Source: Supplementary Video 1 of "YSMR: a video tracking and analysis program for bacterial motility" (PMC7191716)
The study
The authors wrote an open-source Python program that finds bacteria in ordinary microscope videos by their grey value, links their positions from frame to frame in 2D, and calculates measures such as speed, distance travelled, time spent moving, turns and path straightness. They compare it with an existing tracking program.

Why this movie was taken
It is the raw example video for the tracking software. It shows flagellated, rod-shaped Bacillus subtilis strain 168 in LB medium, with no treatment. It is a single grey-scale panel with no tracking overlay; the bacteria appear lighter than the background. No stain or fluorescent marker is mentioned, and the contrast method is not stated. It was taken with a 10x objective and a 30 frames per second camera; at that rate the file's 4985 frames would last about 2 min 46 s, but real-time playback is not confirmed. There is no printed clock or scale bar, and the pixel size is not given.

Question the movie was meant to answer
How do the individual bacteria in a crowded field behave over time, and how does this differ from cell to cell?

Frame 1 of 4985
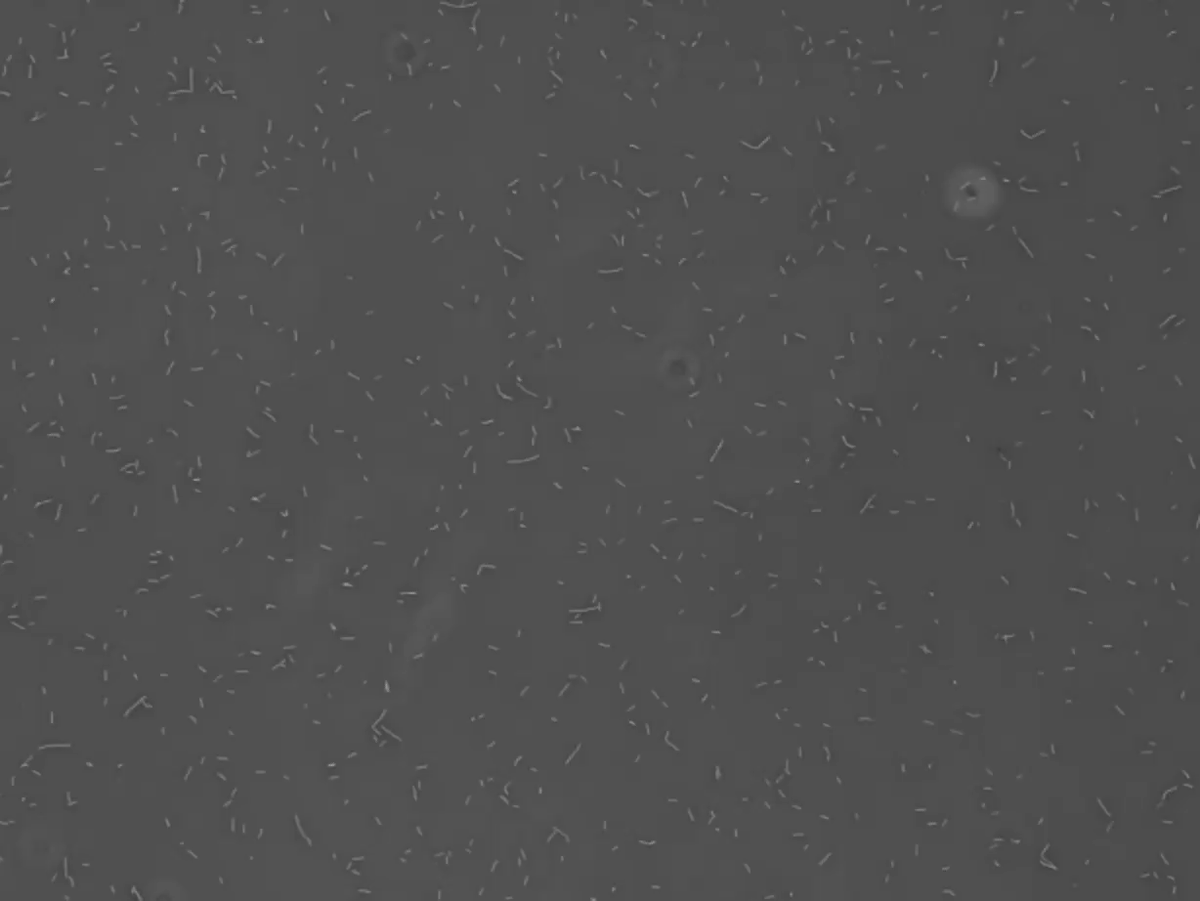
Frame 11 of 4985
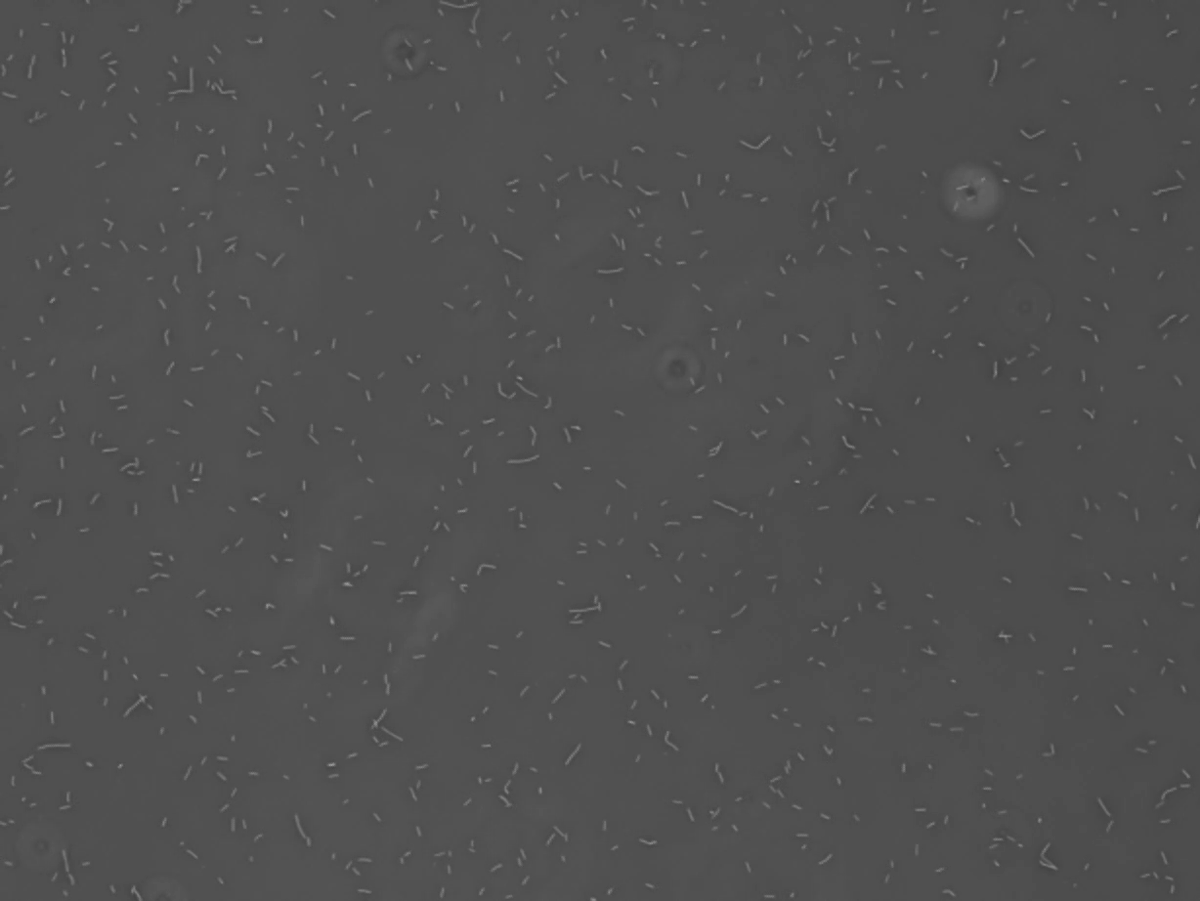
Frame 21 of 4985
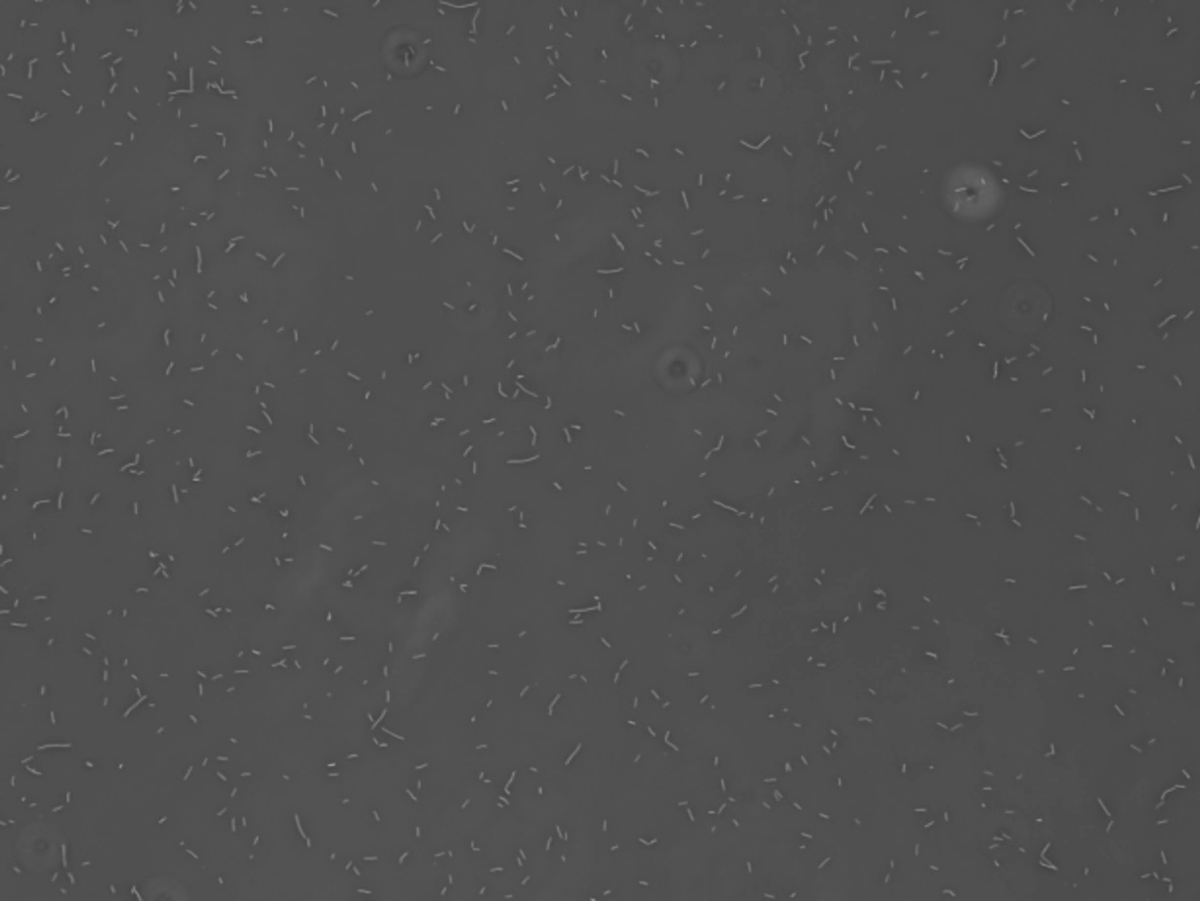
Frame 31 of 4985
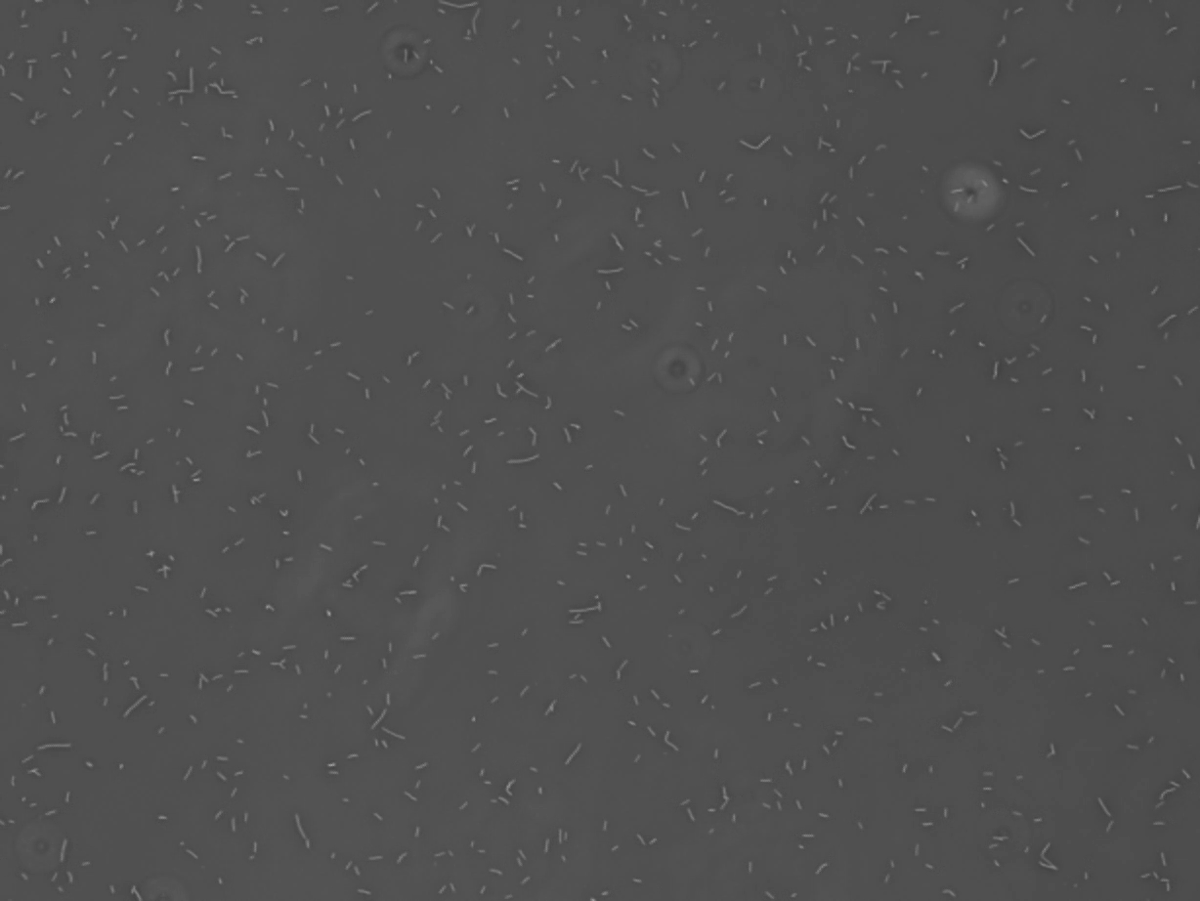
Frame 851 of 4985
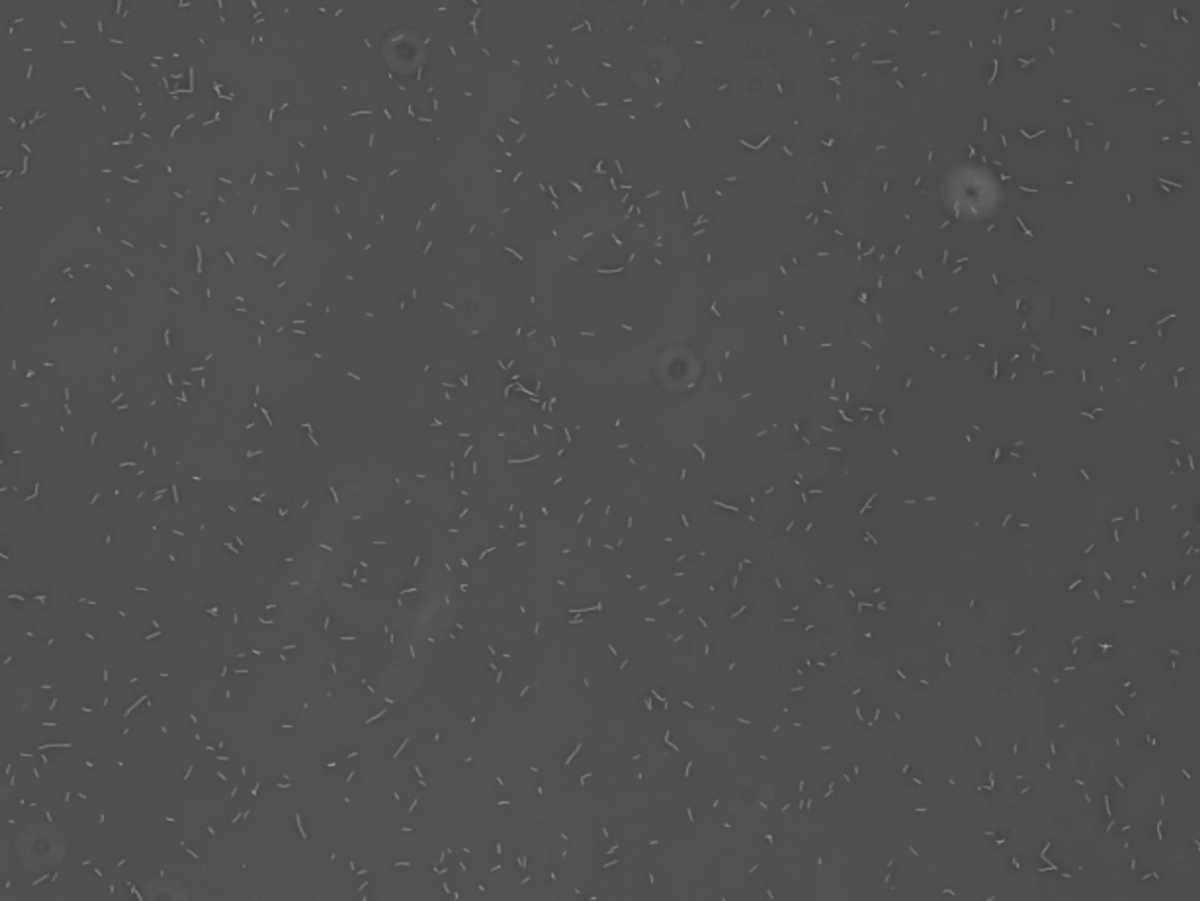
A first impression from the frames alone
A long chain seems to pivot at one spot for most of the film and then lock in one direction. Seen: a long unit lies at about the same spot in many sampled frames, tilted or nearly level and sometimes with partners until about frame 3985. From frame 4127 to the end it stands in one new direction with no clear change. Inference: this may be a chain held at one point that gains a second contact with the glass and becomes fixed, a visible step from one-point to full attachment. The notes describe anchored chains and loose chains but not this transition. Identity across the gaps between samples is not certain.

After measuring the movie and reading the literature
A tethered long bacterial unit swung but never locked
One long bacterial unit held near one end wobbled for the whole movie; it swung once to a new direction while a swimming cell lay across its free end, and afterwards its measured wobble was no smaller, so there is no sign that it locked.

What could not be tested comes first: the movie has no control, no repeat and no intervention, only every ninth frame was available, and the swing is one event in one unit. Its cause is read from the sequence of frames.

The reader saw a long unit lie at varying tilts and then, from frame 4127, stand in one direction, and proposed that a second hold on the glass had fixed it. The pivoting and the change of direction are real. The locking is not supported.

The unit that fits is at x 366, y 117. A rotating curved template follows one body from start to end, and nothing leaves or arrives in its place. It turns about a spot one fifth of the way from its upper-right end, which moves 0.38 px while the far end moves 4.76 px. Whether it is a chain or one long cell cannot be seen.

The swing is about 70-75 degrees in frames 3970-4033. Synthetic overlaps shift the measured angle by at most 6 degrees, so the swing is not a tracking error. A swimming rod approaches, crosses the free end, overlaps it throughout the swing and swims away. A push is the simplest reading.

Several measurements limit that reading. Only this one of 21 contact episodes moved the unit far, and 19 stayed within what it does alone over the same time. Contact is so frequent that coincidence alone is weak evidence. Between contact-free endpoints, turning is similar with and without contact, and another unit, (127,462), made three of its four large swings with no contact. An internal cause therefore remains a rival. Swimmer contacts are not shown to turn tethered units in general.

After the swing the unit keeps wobbling. Its angle covers 21 degrees, the pivot is unmoved, and unobstructed turning is 1.54 degrees per 0.3 s against 1.36 before; over 3 s it is 5.1 against 4.6, with a wide interval. Four fixed units measured identically give 0.25-0.8 degrees per 3 s, so a full lock would have shown; a slight stiffening might not. The late calm plausibly reflects fewer disturbed frames, 8% against 35%. None of the 16 tracked units showed an established change from wobbling to locked.

The source paper reports none of this; its text, Fig. 1 and Supplementary Fig. S1 were examined, and Table S1 was unavailable. Pseudomonas that move from tethered to lengthwise attachment are known, as are swimmers that push passive colloids. What is left is one tethered unit apparently shoved by a neighbour: ordinary, low interest.

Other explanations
1. Second contact and locking (first reader): 0.04. For: one abrupt change, smaller later range. Against: unreduced unobstructed wobble, same pivot, moving far end; fixed units detectable.
2. Own flagellar activity or another unseen cause, neighbour incidental: 0.14. For: (127,462) made 3 of its 4 large swings without contact; 19 of 21 contacts on our unit did nothing beyond its wobble. Against: this unit's largest contact-free change in 4.5 s is 13 deg, against 74 here, and the swimmer overlaps the moving arm throughout.
3. One chain replaced another: 0.01. Continuous kept frames, same length and bow.
4. Separate short rods in contact: 0.02. One smooth curved body when unobstructed; partners come and go. Septa are not resolved, so 'chain' against one long cell is unproven.
5. Overlap-induced angle error: <0.01 for the swing (synthetic maximum 6 deg; clean angles before and after differ).
6. Drift or splice: <0.01. Six of seven fixed units stay within 5-11 deg; the seventh, (312,435), reaches 25 in brief spikes. No break in frame differences.

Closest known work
Nearest for the first reader's idea: PMC6855561 (opened in passages). Tethered Pseudomonas aeruginosa stop spinning and most attach along the long axis in 5-15 min. Same: one-point to full attachment. Differs: our unit does not do this.
Nearest for the swing: PMC11509676 (opened in passages). Swimming Serratia collide with and push passive colloids, giving jump-like displacements over a thermal background. Same: rare large moves from sustained pushing. Differs: free colloids and translation, in many events; here one end-tethered bacterial unit, rotation, one event. That single case is all that is left as new.
PMC5491521 (opened in passages): confined Brownian motion of adhering bacteria; nanometre position, not angle.
PMC9400583 (opened in passages): contacts with rods turn a synthetic active particle; there the self-propelled body turns.
PMC11116446, PMC6282208, PMC13277317: openings only; passive colloid in a swimmer bath, and motile and sessile B. subtilis states.
Searches cover titles and abstracts only.

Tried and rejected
Candidates (378,717) and (127,462): wobble or repeated turning, no lock. Threshold-based orientation kept only 97 of 554 frames; replaced by template rotation. Raw angular SD rejected as a locking test because fewer contacts also lower it. My first contact measure (low template match) gave 5.1 deg rms per step with overlap against 1.4 without, but it is not independent of the tracker. An independent measure (bright pixels around the unit) with contact-free endpoints removes most of that difference, so the general claim that contacts increase turning was dropped. Unit (725,506) was less variable in some windows, not consistently. The unkept frames could not be tested.

